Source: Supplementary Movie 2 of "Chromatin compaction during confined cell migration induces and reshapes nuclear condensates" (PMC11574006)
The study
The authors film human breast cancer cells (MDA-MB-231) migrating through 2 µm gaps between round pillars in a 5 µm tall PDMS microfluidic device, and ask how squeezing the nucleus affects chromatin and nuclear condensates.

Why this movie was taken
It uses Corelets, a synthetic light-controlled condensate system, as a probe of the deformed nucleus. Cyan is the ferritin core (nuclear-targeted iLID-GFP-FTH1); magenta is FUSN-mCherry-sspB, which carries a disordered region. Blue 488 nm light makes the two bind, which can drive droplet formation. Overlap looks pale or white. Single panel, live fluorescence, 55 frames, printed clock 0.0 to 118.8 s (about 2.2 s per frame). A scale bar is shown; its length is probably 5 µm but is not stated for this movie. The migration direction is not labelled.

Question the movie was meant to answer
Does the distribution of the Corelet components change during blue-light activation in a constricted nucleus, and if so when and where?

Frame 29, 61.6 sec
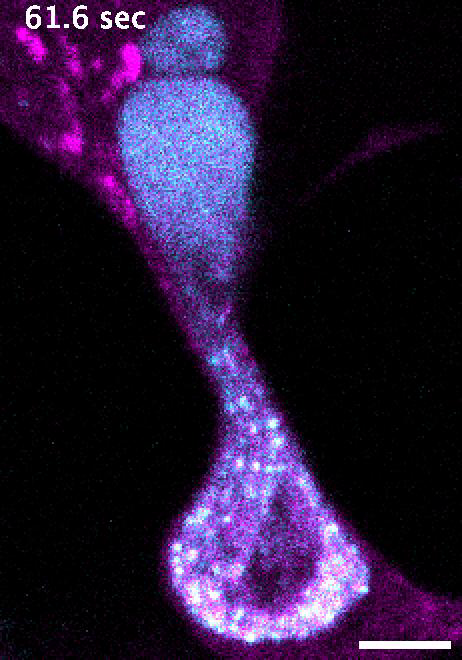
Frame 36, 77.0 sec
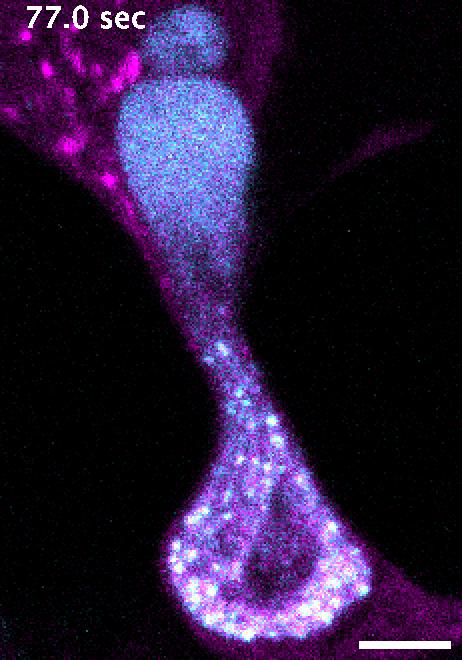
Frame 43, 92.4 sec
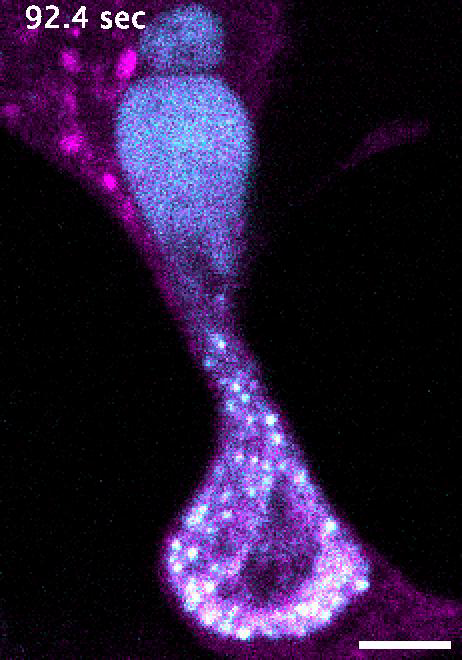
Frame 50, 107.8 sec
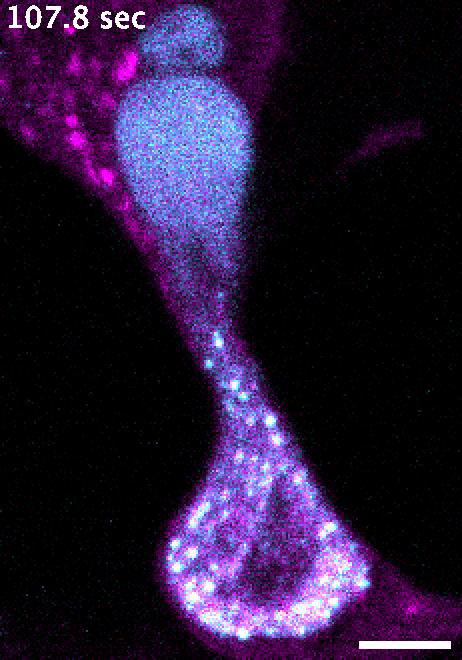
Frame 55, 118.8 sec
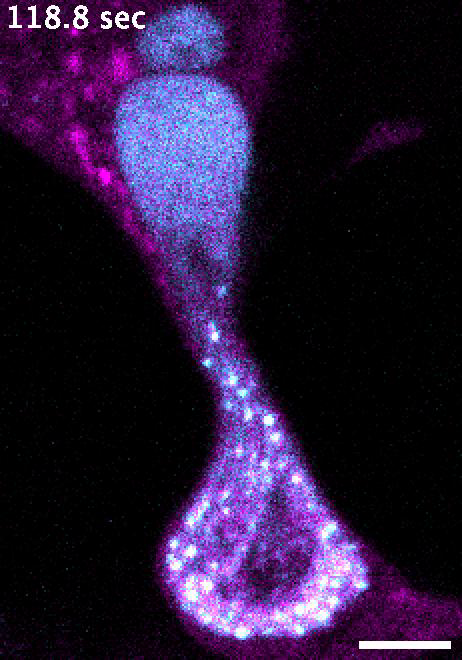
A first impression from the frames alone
The most advanced droplet sits where core-rich and FUSN-bearing nucleoplasm meet, and keeps strengthening late. Frames: a faint punctum lies in otherwise core-poor material from about 62 s, moves toward the smooth lobe and becomes clearly bright in both components by 114 to 119 s. It lies at or near the end of the core-rich tongue. Inference: where the core-rich but FUSN-poor lobe meets material from the FUSN-richer side, the local mixture may cross the condensation threshold although neither the pocket nor the lobe does. This would be condensation at a mixing front. The rival is a droplet nucleated further back, carried forward, and brightened by focus or by local supply from the tongue.

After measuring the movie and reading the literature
Leading droplet looks carried, not born ahead
In the one squeezed cancer-cell nucleus filmed, the most forward light-induced droplet is real and brightens late, but it is first detectable in the narrow neck, at the front edge of the rear material and about half a minute earlier than reported, and then moves forward; nothing shows that it was created where two nuclear mixtures meet.

This concerns one droplet in one nucleus. There are no z planes, no chromatin marker and no second Corelet movie, so origin and cause remain inferences.

When blue light drives Corelet condensation in this half-squeezed nucleus, droplets fill the trailing end and string out along the neck. One punctum leads. The first reader proposed that it was born late, where core-rich material from the advancing lobe meets FUSN-bearing material.

The punctum is real. Its core contrast beats every selection-matched null box in 8 of 8 five-frame blocks from frame 16, and only marginally in 1 of 3 blocks before. It is thus detectable from about 33-35 s, not 62 s. It is first seen in the narrowest part of the neck, at the edge of the dense trailing material. There the material behind is rich in both components, while that ahead is poor in both; the tip of the core-rich tongue lies about 2.3 um away. The gap narrows to about 1.2 um by the end. The lobe is not FUSN-poor per pixel either. A mixing front at birth is therefore unsupported, though nothing earlier than frame 16 is resolved.

Forward carriage fits the published flow, which is fastest and coherent inside the constriction. Here it is inferred from roughly parallel streaks. The droplet does outrun those behind it, as stretching flow would produce, but this was not measured independently.

The late rise is genuine: core gain +2404 +/- 662 between frames 41-45 and 51-55, against +270 +/- 241 in the null. It is not steady; the spot was already bright at 44-53 s, then dimmed while blurring. Focus cannot be separated from growth in one plane. FUSN in frames 31-40 is unreliable because the droplet passes a magenta spot present from the start.

Two measurements go against my reading. Of the five droplets compared, this one has the largest relative gain, 61%. And core just ahead of it doubles as it brightens. Both would fit late feeding by the tongue. Against feeding, the two droplets behind gain as much in absolute terms, although partly saturated, and core ahead and behind are equal at the end.

The paper shows apparently this cell to 60 s in Fig. 3d, counts small 'middle' droplets and maps the two halves in Fig. S5. Ordinary Corelet growth over minutes is known. Condensation in a moving stoichiometric window is known in vitro.

Verdict: a real droplet, misdated, most simply formed in the neck from trailing material and carried forward (about 80%).

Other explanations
(a) Birth at a core/FUSN mixing front, about 5%. Needs a core-rich, FUSN-poor neighbour at birth and more events at such boundaries. AGAINST: at onset the tongue is 2.3 um away and the gap is poor in both; the lobe is not FUSN-poor per pixel (red 122 against 68 in the pocket). FOR: red/green ratio does vary along the neck, and birth before frame 16 is not resolved. Preference across cells could not be tested.
(b) Carried, then fed late by tongue core, about 10%. FOR: core ahead doubles, largest relative gain, gap narrows. AGAINST: absolute gain is no larger than that of the two next droplets, farther from the tongue; core behind (40) equals core ahead (41) at the end; slow partial FRAP recovery of core, about 30-45% in 30 s over 0.5 um, makes long-range supply harder (inference).
(c) Focus or z motion explains the mid-movie dip and part of the recovery, about 35%, compatible with the main account. FOR: fitted sigma 4.3 px at the dip, 2.6-3.2 in the other blocks from frame 16. Only z planes could settle it.
(d) Noise, saturation or bleaching artefact, under 2%.

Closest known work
PMC11574006 (source, opened at passages and figures): same system, trailing preference, small 'middle' droplets, fastest neck flow. What is left is only the path and uneven brightness of one droplet.
PMC12254321 (opened at passages): nuclear Corelets grow and coarsen over 3 min of activation; same probe, unconfined U2OS cells, no neck.
PMC10402192 (opened at passages): counter-diffusing DNA and peptide condense in a fixed stoichiometric window as a moving front. Closest to the proposed mechanism, but in vitro.
PMC11862009 (abstract only): confinement alters HP1a condensates; no mixing front.

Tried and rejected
Tracks before frame 16 were rejected (no excess over the selection-matched null). Some neighbour tracks jumped or merged, so only clear segments were used. FUSN fits in frames 31-45 were rejected because of the magenta spot. My first narrow-strip values ahead gave FUSN 76-85 in frames 16-25, above cytoplasm, against the 'poor gap'; masking the spot and using strip medians gave 51-60. My first report said null apertures did not rise late; they rise slightly, +270 +/- 241. The single-frame z-scores used a peak-picked position and are replaced by a check. Strip red/green ratios were not used as concentration because cytoplasm contributes. Tongue-tip and edge thresholds (45, 50) are arbitrary. Exact matching to Fig. 3d failed.

